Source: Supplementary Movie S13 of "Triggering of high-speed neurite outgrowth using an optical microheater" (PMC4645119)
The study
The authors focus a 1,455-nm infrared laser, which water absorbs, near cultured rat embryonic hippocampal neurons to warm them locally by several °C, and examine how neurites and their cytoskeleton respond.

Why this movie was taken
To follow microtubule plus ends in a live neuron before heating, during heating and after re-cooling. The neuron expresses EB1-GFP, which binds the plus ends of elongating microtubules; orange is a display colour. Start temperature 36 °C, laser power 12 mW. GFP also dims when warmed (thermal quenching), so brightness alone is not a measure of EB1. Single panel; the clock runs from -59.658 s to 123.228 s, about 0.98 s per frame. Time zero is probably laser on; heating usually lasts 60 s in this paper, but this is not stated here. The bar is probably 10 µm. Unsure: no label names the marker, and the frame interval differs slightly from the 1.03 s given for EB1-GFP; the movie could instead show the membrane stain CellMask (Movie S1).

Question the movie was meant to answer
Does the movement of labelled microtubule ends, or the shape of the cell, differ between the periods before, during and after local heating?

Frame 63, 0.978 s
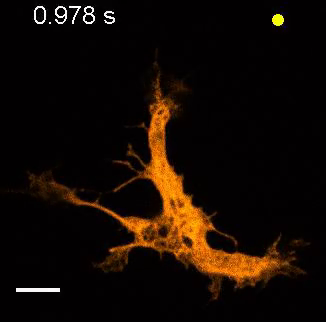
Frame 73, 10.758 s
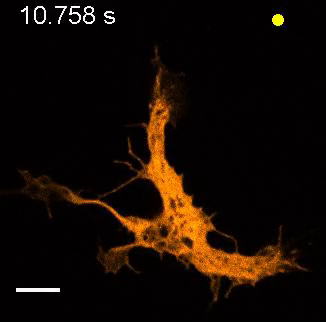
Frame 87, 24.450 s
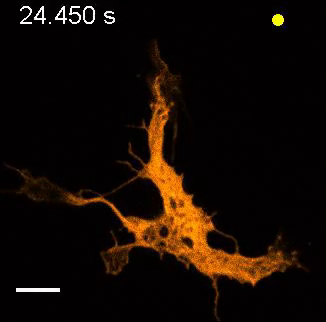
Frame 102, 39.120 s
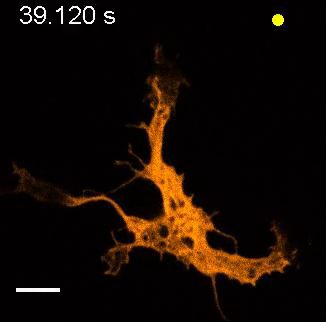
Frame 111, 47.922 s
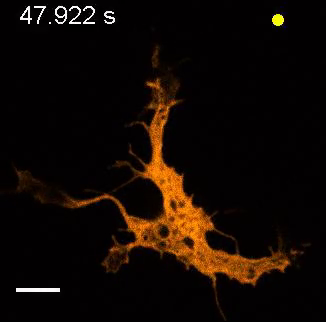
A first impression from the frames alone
The thin neurite arches within seconds of heating, as if it had gained excess length, then relaxes part of the way. Seen: a nearly straight shaft becomes a smooth arch of about 4 µm by 57-58 s, with its base fixed and its growth cone not pulled inward, then straightens by roughly 40-50% after cooling. The largest displacement lies beyond the bridge attachment, so the bridge alone does not explain it. With the ends not approaching, the contour must lengthen. Inference: microtubule growth or motor-driven sliding, or growth-cone neck consolidating into shaft, may push length into the neurite. The onset precedes the upright shaft's thinning by over 10 s, which suggests a different mechanism.

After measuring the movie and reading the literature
A heated neurite bows toward its side filament
In one neuron warmed by about 5 °C, a thin, nearly straight branch bowed sideways by about 4 micrometres within a minute and partly relaxed on cooling; a side filament that shortened at the same time may have pulled it, but whether pull or new inner length caused the bow was not tested.

What is untested comes first: the cause. No force, actin or microtubule marks were recorded, the bridge was never cut, and the arch was seen in one neurite of one cell, with no match in five other movies, of which two had a usable shaft.

The shape change itself is real. In the minute before heating the arch height stays at 0.70 ± 0.11 µm. It leaves that range at about 6 s, climbs to 4.4 µm at 56 s and loses 37% of the gain after cooling. The soma is still, and the slow climb does not match an optical distortion.

One premise of the first reader's mechanism fails. The shaft's far end, taken as its junction with the growth cone, comes about 1-2 µm nearer the soma at all four thresholds, while the arc to it grows by about 0.9-1.8 µm. So added length accounts for only about half the arch. The cone as a whole is not pulled in; its centroid goes outward by 1.5 µm.

The second premise is partly right, and I correct my own earlier reading. Measured in one coordinate frame, the largest displacement early lies at, or just on the soma side of, the traced bridge junction; by the end its centre is about 1 µm on the soma side. The strongest curvature stays close to the traced junction.

The bridge takes part in the event. Its kinked stub straightens by 10 s. It then shortens by a quarter to a third with only a small bow, up to 0.56 µm, keeps about the same angle, and lengthens again on cooling. A passive filament of fixed length would have bowed far more, so it shortened or was under tension (inference).

Yet a pull alone is not enough. The soma-side segment becomes convex, from 0.45 to about 1.0 µm; the neck moves to the opposite side; and signal per length does not drop. Slack or added length is needed as well. The source paper's faster comets and dynein dependence make internal pushing plausible, but it does not report this bending in text or in the figures viewed, including S14, which comes from this movie. Lateral deflection of axons by a pull is known (PMC5478281).

I put bridge pull plus slack at 45%, internal pushing at 30%, cone remodelling at 20%, artefact at 5%. Cutting the bridge during heating would separate the first two.

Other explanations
1. Length added or pushed in from inside (polymerisation, motor sliding), shaft buckles, about 30%. For: convex segment, peak on the soma side late, neck displaced the other way, arc gain of 0.9-1.8 µm, unreduced signal; source reports faster EB1 comets in heat and near-complete loss of outgrowth with ciliobrevin D. Against: half the slack is neck approach; bending starts at mid-shaft near the bridge; no material marks; S5 axon does not arch (1 case).
2. Cone remodelling moves the neck back and releases shaft tension; bridge takes up slack, about 20%. For: neck approach at four thresholds, cone narrowing. Against: cone centroid goes outward.
3. Convection, focus or lensing artefact, about 5%. Against: 55 s climb, soma fixed, arch persists after laser off; S8 flow panel shows none by eye.

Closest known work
Nearest opened: PMC5478281, unheated olfactory axons: a sideways pull deflects an initially straight axon to a peak, and tension sets the geometry. Same lateral-force logic. What is left as new: bending during a 60 s warming with partial return, in one neurite, with a convex rather than straight proximal segment.
PMC4645119 (source, opened): same cell and heat; outgrowth and comet speed only.
PMC8921355 (opened): review; growth toward heat by polymerisation and sliding; no shaft bending in passages read.
Abstracts only: PMC8960877 (filopodia buckle, pull, change length), PMC3823856 (bulk microtubule advance), PMC4739764 (kinesin-1 sliding pushes axon tips). Seven searches found no report of heat-induced arching of an anchored shaft.

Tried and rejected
Withdrawn: 'peak coincides with the bridge within 3 px', a mixed-coordinate comparison, replaced by a check. Withdrawn: bridge path/chord as proof of tautness. Fixed-column chord as a test of end approach, nearly constant by design. Line-extrapolated junction before heating, wrong because of the stub. EB1 streaks as material marks: too faint and not lattice marks. Within-cell controls were inconclusive: upright shaft bow 1.04 to 1.39 µm during heating and 1.96 after; right-arm bow changes sign (-0.73 before, +0.95 late in heating, but +0.53 in the first 30 s), so a milder shape change elsewhere in the cell is not excluded. Post-cooling rise in shaft/soma signal (to about 6) unexplained. Two runs of the coordinate test failed on a coding error.

